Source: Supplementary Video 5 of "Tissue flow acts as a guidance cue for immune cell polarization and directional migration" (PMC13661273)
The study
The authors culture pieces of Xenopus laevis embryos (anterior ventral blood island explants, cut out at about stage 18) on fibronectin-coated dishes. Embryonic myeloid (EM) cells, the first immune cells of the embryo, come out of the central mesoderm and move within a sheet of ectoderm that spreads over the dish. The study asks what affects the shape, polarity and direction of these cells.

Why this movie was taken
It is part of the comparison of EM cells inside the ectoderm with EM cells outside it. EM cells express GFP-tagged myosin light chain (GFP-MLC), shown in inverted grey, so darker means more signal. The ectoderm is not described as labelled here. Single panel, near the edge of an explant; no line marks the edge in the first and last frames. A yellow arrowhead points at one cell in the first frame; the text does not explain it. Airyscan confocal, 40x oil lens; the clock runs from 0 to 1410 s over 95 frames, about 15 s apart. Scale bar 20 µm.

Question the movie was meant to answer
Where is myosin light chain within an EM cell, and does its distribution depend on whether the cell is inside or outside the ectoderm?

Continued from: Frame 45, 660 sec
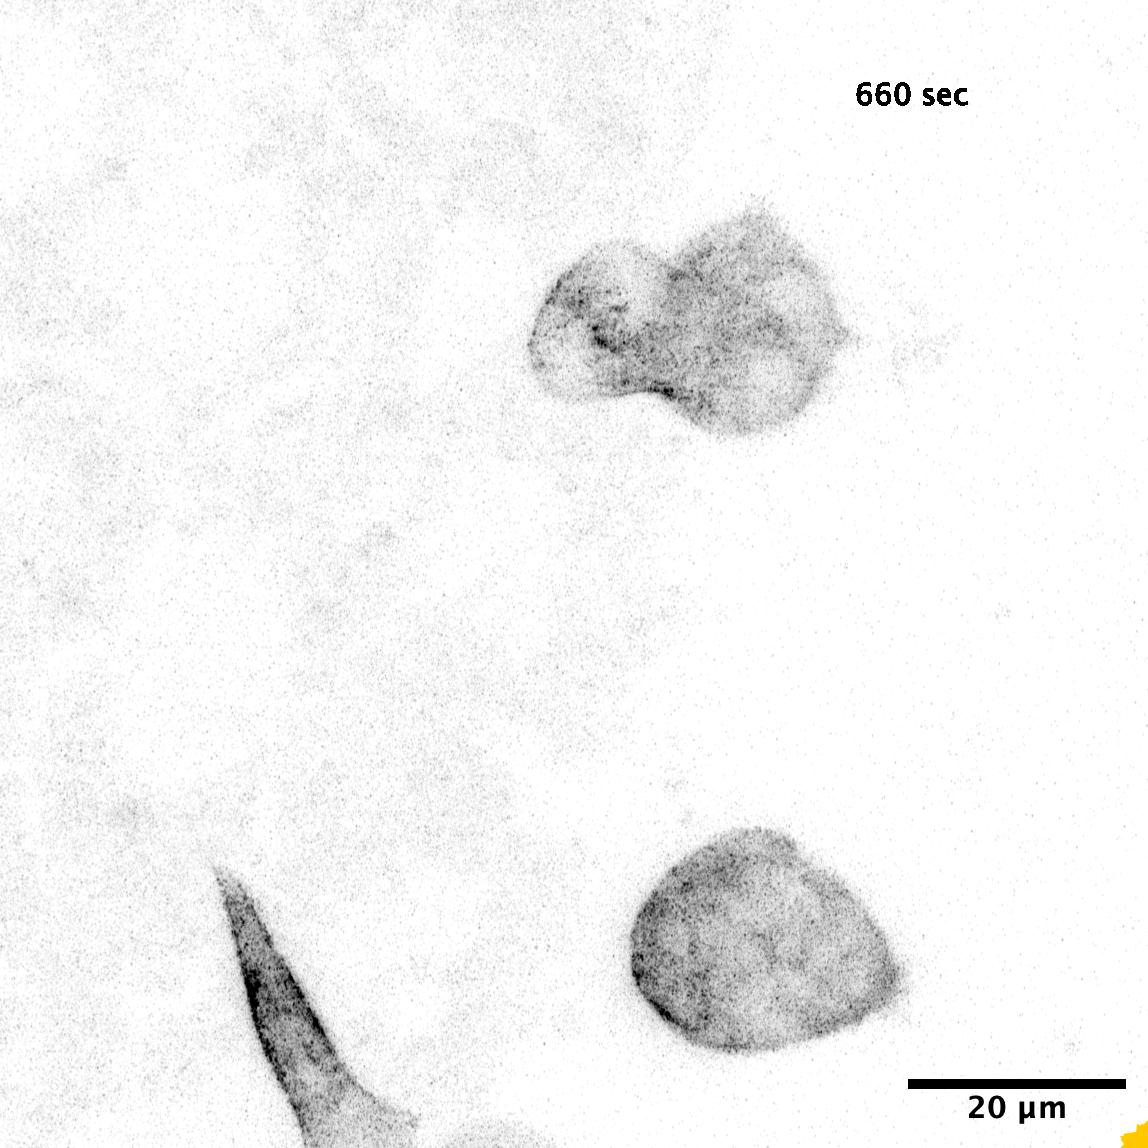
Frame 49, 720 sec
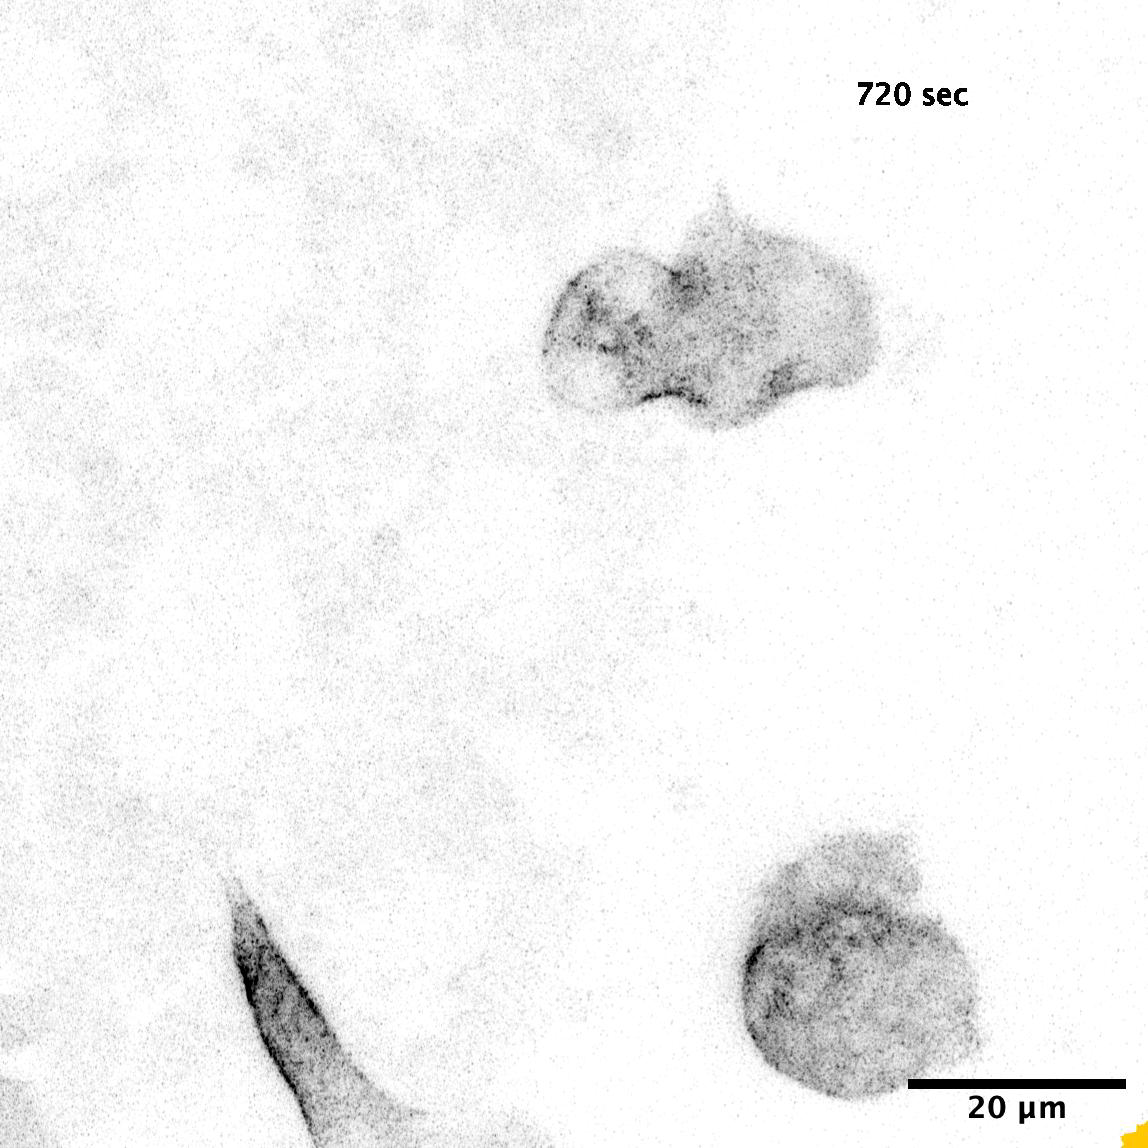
The third cell hauls its whole body toward the dish, in the order of a contractile rear: its ectoderm-facing back advances about 10 µm after 675 s, at a steady 3-4 µm per 15 s, while its front stalls, so the cell rounds up. MLC meanwhile shifts from a band on one flank to an arc covering the back and border-side flank by 705 s. In the last 15 s the front jumps about 6 µm and an MLC-poor lobe extends about 7 µm along the border, beyond the arc. Membrane lifting off contractile cortex would explain this, but the lobe's ragged edge also fits actin-driven ruffling.

The marked cell's head shrinks and rounds by 690 s, then extends about 4 µm, with little rear advance. On its exposed flank an MLC patch appears at 705 s, before a notch forms there, supporting local contraction. MLC also lies on both sides of the neck, which remains about 11 µm wide. A thin spike extends from the opposite flank.

The longer neighbour withdraws little more than 1 µm of tail.

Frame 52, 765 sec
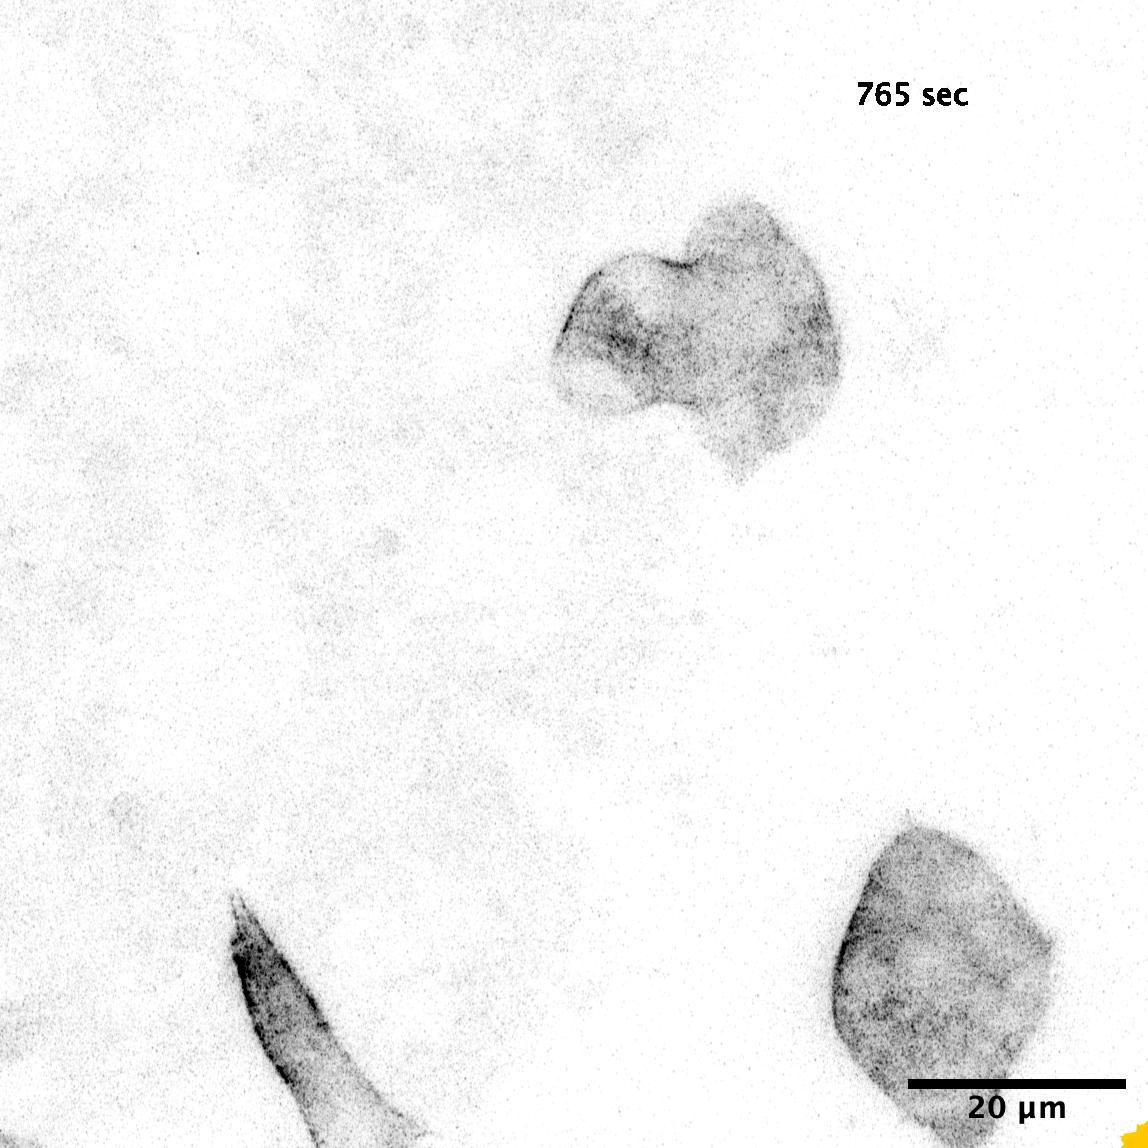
The third cell is crawling free with myosin behind it, showing that a cell apparently wholly beyond the ectoderm's faint background can still be polarised. Its back advances steadily by about 8 µm; its dish-facing front gains about 4 µm in 15 s, pauses, then gains about 2.5 µm. MLC at the lobe's base disperses by 735 s as the lobe merges into the body and sharpens to a point. A concave edge joins this point to the dish-facing corner, suggesting tension between adhesions and favouring an attached, actin-driven protrusion over a simple bleb. The edge later bows out, while MLC rebuilds along the back by 765 s.

The marked cell pulls back its front by about 3.5 µm, mostly by 735 s, as MLC bands the exposed flank and reaches the front. MLC then collects inside the head, leaving a patch near the front, while MLC-poor lobes extend from both flanks. The old leading edge is thus no longer myosin-free, and protrusion has split sideways.

The longer neighbour concentrates MLC near its tail's base.

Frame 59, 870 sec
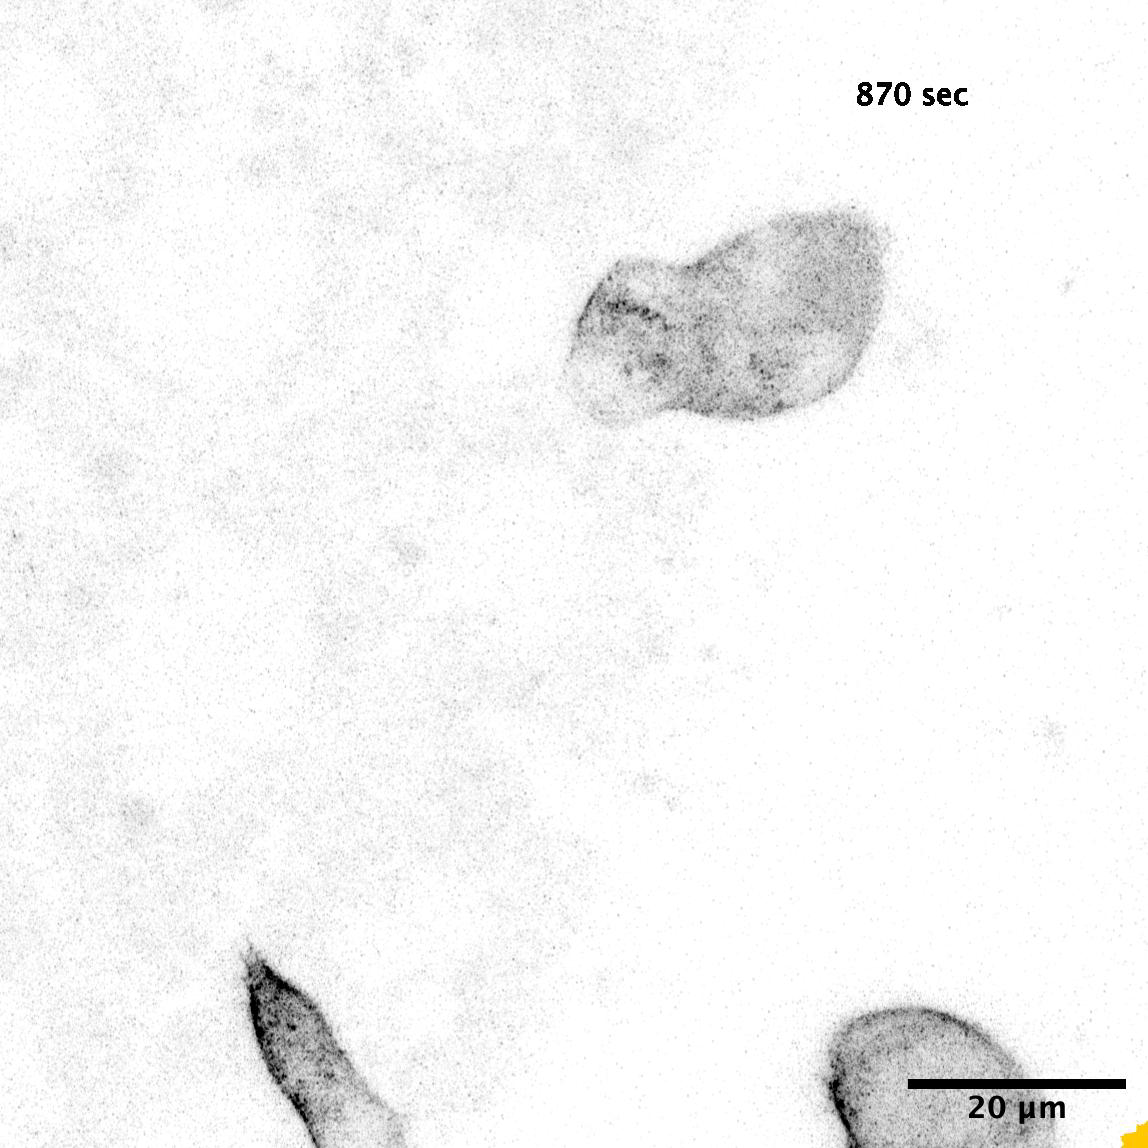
The third cell swings its myosin round by roughly a right angle and then restores it on the first side, so outside the ectoderm polarity exists but its axis is easily reset. MLC thickens on the ectoderm-facing flank at 780 s and packs into a patch beside the border-side lobe by 795 s, as that lobe is withdrawn. The edge recedes about 8 µm in 30 s, then more slowly, reaching about 17 µm. Meanwhile the dish-facing corner extends briefly, and an MLC-poor bulge later protrudes back toward the ectoderm. At 840 s an MLC arc caps the receding edge, as a new rear would, but it thins into a weak rim by 855 s. By 870 s the densest band lies on the ectoderm-facing flank again, where the bulge has been drawn in. The opposite end is out of view, so travel along the border is only probable.

The marked cell resolves its split front: MLC foci gather near one side lobe by 810 s, before it retracts 3-4 µm, while the other side's corner leads the tip forward about 4-5 µm. The rear gains only about 1.5 µm, and its clump loosens into a curved strand and foci.

The longer neighbour withdraws about 4 µm of tail by 795 s, then stalls with MLC still dense there.

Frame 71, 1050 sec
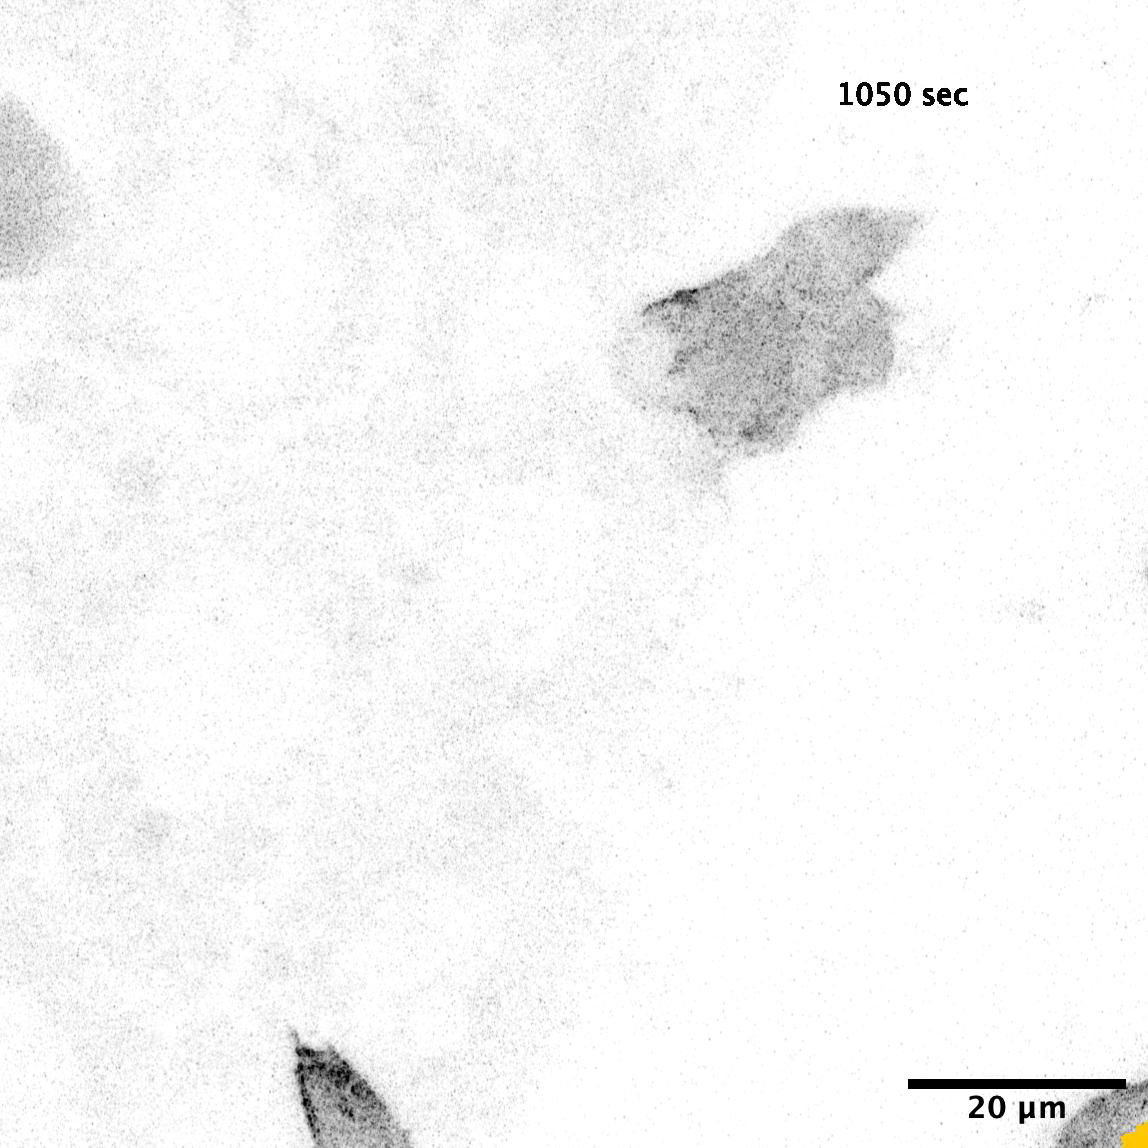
The marked cell extends, retracts and re-extends its front, with myosin shifting in step. The tip first gains about 2.5 µm by 885 s, then withdraws about 7.5 µm by 945 s. At 915 s an MLC line arcs across the cell just behind the neck; by 930 s MLC lines both flanks and rims the exposed front, consistent with cortical contraction. By 960 s that front rim is gone and broad MLC-poor lobes spread forward and sideways, while MLC packs densely at one rear flank. Loss of front contraction probably permits this spreading. The tip regains about 8 µm and later forks, as rear myosin thins. The back advances only about 4 µm; its pale end lies behind an inner MLC border, perhaps as a thin trailing margin or bleb.

A new cell enters from deeper ectoderm, its smooth convex front advancing about 4–5 µm after 960 s without a myosin band.

The longer neighbour's tail advances about 9 µm behind a dense MLC cap.

The third cell keeps dense MLC at its ectoderm-facing flank until about 945 s. That flank recedes about 20 µm, so travel is again partly toward the dish, before most of the cell leaves view.

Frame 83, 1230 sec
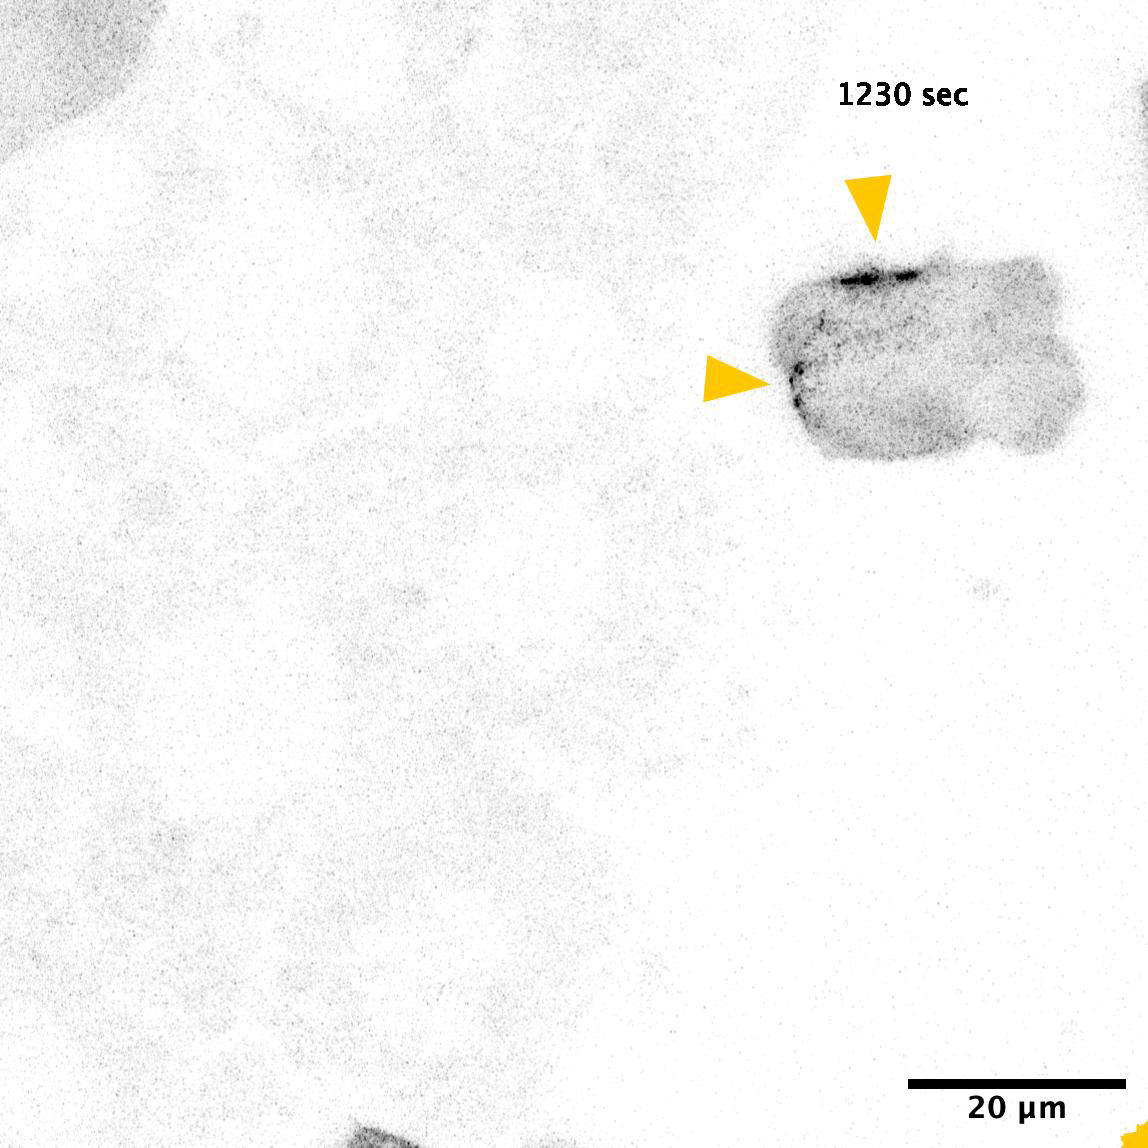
The marked cell pulls its rear up to the ectoderm's edge and is now probably free of it, its back having moved about 14 µm without a fixed myosin site. MLC first thickens on one flank as the forked front withdraws. By 1110 s MLC lies at one side of the head's base and at the opposite rear flank, with MLC-poor lobes beyond both, probably membrane pushed out past contracting cortex. From 1125 to 1170 s MLC is almost diffuse, with only a thin rim and small foci. The front still gains about 4 µm and the back about 2 µm in that time, so slow advance of either end seems not to need a strong rear cap. By 1185 s MLC forms a U around the back and both flanks, and by 1200 s a pale bulge has pushed out behind it. The back then jumps about 3.5 µm as the bulge is drawn in, leaving a dense flank band and a small rear patch.

The longer neighbour, inside the ectoderm, travels about 10 µm. MLC stays dense at its tail until about 1110 s, then thins to a rim as the cell leaves view.

The deeper cell withdraws its first front by about 1140 s and spreads in along a new line, its edge still band-free. Another rounded cell briefly enters from the dish side.

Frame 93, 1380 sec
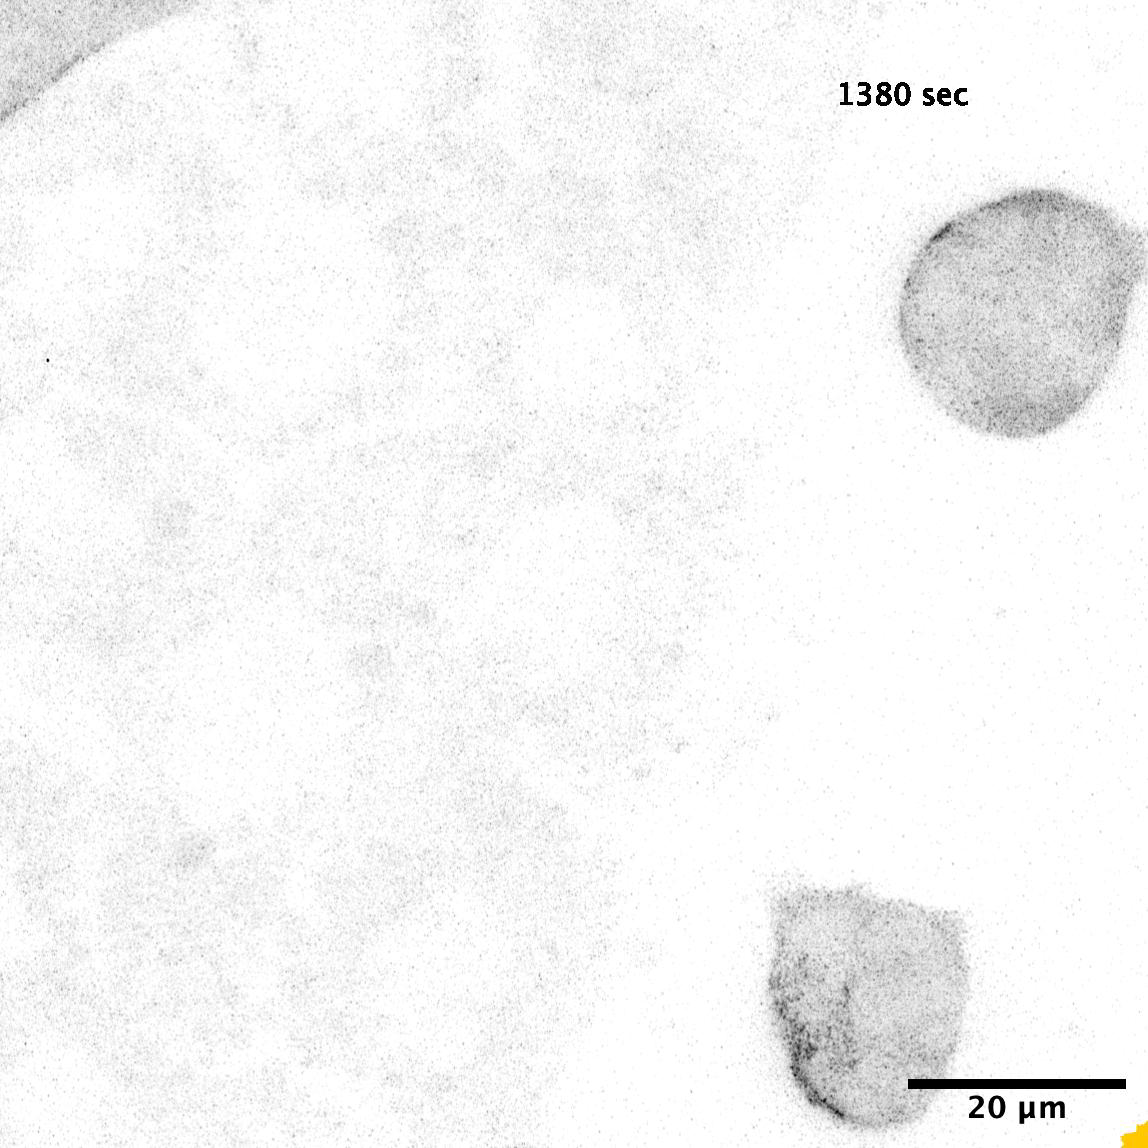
The marked cell, now outside the ectoderm, gathers its myosin at one site, uses it briefly, loses it, then builds another on a different side. By 1260 s the separate flank and rear patches give way to one dense MLC band along the ectoderm-facing side, by merging or by one outlasting the other. The back moves in about 7 µm by 1275 s while the front holds. The tip then slips back about 3 µm, so the cell has shortened from about 29 to 21 µm by 1290 s, as expected of rear contraction. The band breaks into patches by 1305 s, and by 1320 s only a small patch remains, on the side facing along the border. The back pauses while small lobes come and go on several sides. At 1365 s a dense MLC arc forms again, about 80 degrees round from the earlier band, but it thins to a faint line within 15 s. The back gains 2-3 µm after 1350 s, and by 1380 s the cell is almost round, with one protrusion toward the dish.

Rounding is not the rule outside. Another cell, possibly the third returning, travels along the border, its blunt, MLC-poor front gaining about 10 µm after 1350 s with MLC concentrated at its rear and ectoderm-facing flank.

The longer neighbour leaves view. The deeper cell gains a thin MLC line along its visible edge, perhaps now a flank rather than its front.

